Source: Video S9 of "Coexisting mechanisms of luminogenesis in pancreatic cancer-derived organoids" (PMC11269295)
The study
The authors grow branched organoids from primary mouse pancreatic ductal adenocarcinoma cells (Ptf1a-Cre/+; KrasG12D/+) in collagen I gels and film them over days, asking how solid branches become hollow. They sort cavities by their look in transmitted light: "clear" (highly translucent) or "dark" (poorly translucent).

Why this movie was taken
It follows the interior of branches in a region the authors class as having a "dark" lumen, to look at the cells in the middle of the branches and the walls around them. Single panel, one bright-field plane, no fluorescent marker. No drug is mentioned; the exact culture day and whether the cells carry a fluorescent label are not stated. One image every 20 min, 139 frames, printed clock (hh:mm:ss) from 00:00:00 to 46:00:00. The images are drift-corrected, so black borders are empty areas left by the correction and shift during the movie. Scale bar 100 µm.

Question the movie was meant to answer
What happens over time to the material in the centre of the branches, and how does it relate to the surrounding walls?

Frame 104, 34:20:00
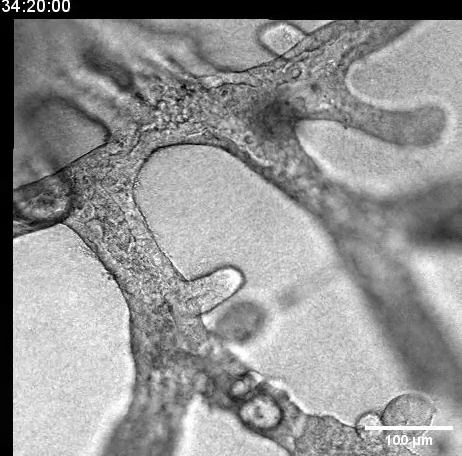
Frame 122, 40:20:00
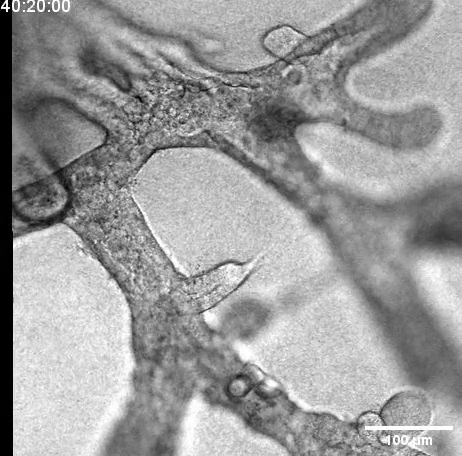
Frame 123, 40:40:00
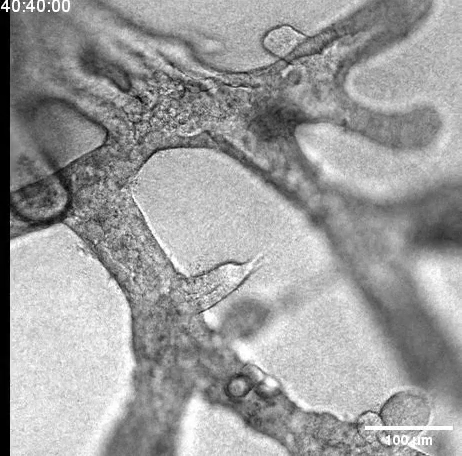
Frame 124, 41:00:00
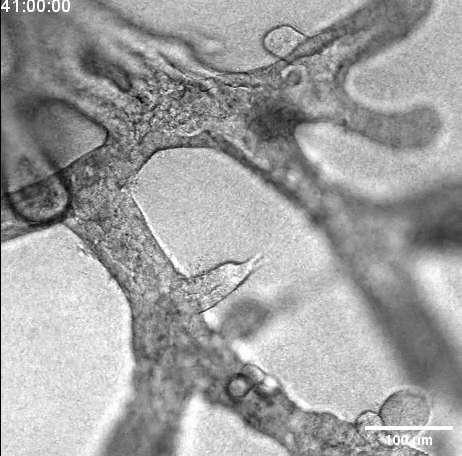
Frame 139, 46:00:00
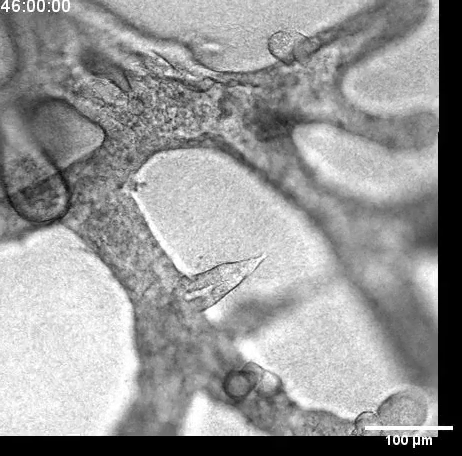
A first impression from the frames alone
A bud that stayed blunt for 36 h becomes a spike within about 1–2 h, roughly parallel to the neighbour's process. Seen: the bud end is rounded until about 36:20, pointed by 37:20–38:00, frayed around 40 h, then drawn into one sharp point that hardly advances. Its long axis is roughly parallel to the older process from the neighbouring branch, and the switch comes when that process has nearly reached the adjacent bud. Inference: tension carried by collagen along this axis may have converted a blunt bud into a pulling tip. A rounded-to-spiky switch late in culture runs opposite to the expected rounding of tips before lumens form. Gradual refocusing of this bud contributes to its look, but the outline itself changes.

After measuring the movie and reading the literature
A rounded tumour-organoid bud abruptly sprouts a spike
In one movie, 1 of 6 rounded organoid ends in view, smooth for 36 hours, opened its end within about an hour and pushed a thin spike about 27 µm into the gel; what triggered it could not be tested.

First, what is missing. There is one event, 1 of 6 rounded ends in one movie, in one unlabelled plane. Whether the spike is a cell process, whether it grips the gel and what triggered it would need a z-stack, an actin label, traction imaging and cutting of the neighbour's process. None can be done here.

What is seen is solid. For about 36 h the bud ends in a smooth arc. At 36:40 the arc opens at one corner, at 37:00 a thin point stands outside it, and over two hours the point lengthens while the bud end narrows behind it. It advances about 27 µm in about 2.7 h, then stands still for about 7 h (scale).

Focus is the obvious worry, because the bud sharpens slowly throughout. But the rim across the tip lost about three-quarters of its contrast between frames 110 and 113 while the side rim of the same bud kept nearly all of its own. Registration shifts were tiny. Four other rounded ends stayed rounded; the sixth, out of focus, later loses its round end towards the incoming process. A hidden spike at another depth is unlikely, not excluded.

The proposed cause fares worse. The process had been near for hours. Spike and process are parallel, but the bud already pointed that way at frame 108. Gel 50 µm ahead moved fastest towards the bud in the windows starting at frames 114-120, after onset at 111; the side gel hardly moved. That does not look like a tension burst that made the spike, although a smaller pulse at frames 99-102 came before it. Nor is a pulling tip shown: at the peak, motion grew with distance from the tip and the opposite branch was drifting inwards, so loop contraction may explain it. The last window leans weakly towards a tip pull. The trigger stays undecided.

No rounded end turned spiky in the five other movies opened, and in mmc4 spiky tips round up.

The paper describes spiky tips rounding, never the reverse, in the passages read, all five figures, and Figs S1 and S2. Its basal cell expulsion from buds is a rival, but leaves a round bud and separate bodies. TGFβ-1 has produced late spiky branches in this kind of organoid. What is left as new is small: one timed, apparently undrugged switch in a single bud.

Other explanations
1. Refocusing reveals a spike already present at another depth (about 12%). For: the bud sharpens slowly while the main branch defocuses after about frame 109. Against: cap lost within 1 h with side-rim contrast kept, and the spike grows over 8 frames. No z-stack to settle it.
2. Spontaneous leader-cell protrusion, no cue from the neighbour (about 50%; preferred form of the best explanation). For: 1 of 6 ends, known protrusive state of these cells. Against: the adjacent bud also loses its round end towards the process.
3. The gel motion comes from contraction of the loop or leftward carriage of the right branch, not from the new tip (about 55% for the gel motion). For: the branch wall drifts about -0.5 px/h in windows starting at 105-117; for frames 116-122 displacement rises with distance (-1.18 px at 12 px ahead, -2.77 px at 52 px), opposite to a point pull at the tip. Against: the surge follows the spike, the wall does not surge, and in the last window (frame 135) near gel moves slightly more than far gel (-1.13 against -0.90 px/h).
4. Cell expulsion from the bud's basal side, or rupture (about 8%). For: Fig. 3E and Fig. S1E show basal elimination at bud ends, and ends look frayed around 40 h. Against: that leaves a round bud and separate bright bodies; here no body detaches and the end closes to one point.
5. Registration artefact (under 3%): shifts 0.2 px or less at the switch.

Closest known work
Nearest: PMC12176653 (passages read). Branched PDAC organoids given TGFβ-1 on days 11-13 form 'invasive spiky branches', read as EMT. Same late direction; differs in being drug-induced and reported at organoid level. Left as new: the switch timed in one bud, with no drug mentioned.
PMC9445099 (passages read): same organoid system; spiky tips in extension, then protrusions retract and tips round, with contraction aligning collagen in front of branches. Only spiky-to-round in the passages read.
PMC8115695 (passages read): mammary branches led by protrusive cells pull collagen in pulses, strongest at the tip. Here displacement during the main surge is not strongest at the tip.
PMC3972096 (passages read): breast structures in collagen transmit tension over long range and merge. Closest to the proposed cause; no blunt-to-spike switch in the passages read.
PMC11161601 (search abstract only): collagen I drives a force-dependent YAP loop for leader cells.

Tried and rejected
Rim width at fixed positions near the tip jumped between features and was not relied on. An automatic front for the neighbour's process was too blurred for a speed. Gel patches overlapping the spike in a check were replaced by patches further ahead. The a check script stopped with an indexing error after printing the windows used. Parallel direction was rejected as evidence of tension. A pull centred on the tip was tested by the distance profile and came out against in frames 116-122; the last window of a check leans weakly the other way. 'Gel motion only after the spike' was rejected as too strong: a smaller pulse occurs at frames 99-102.

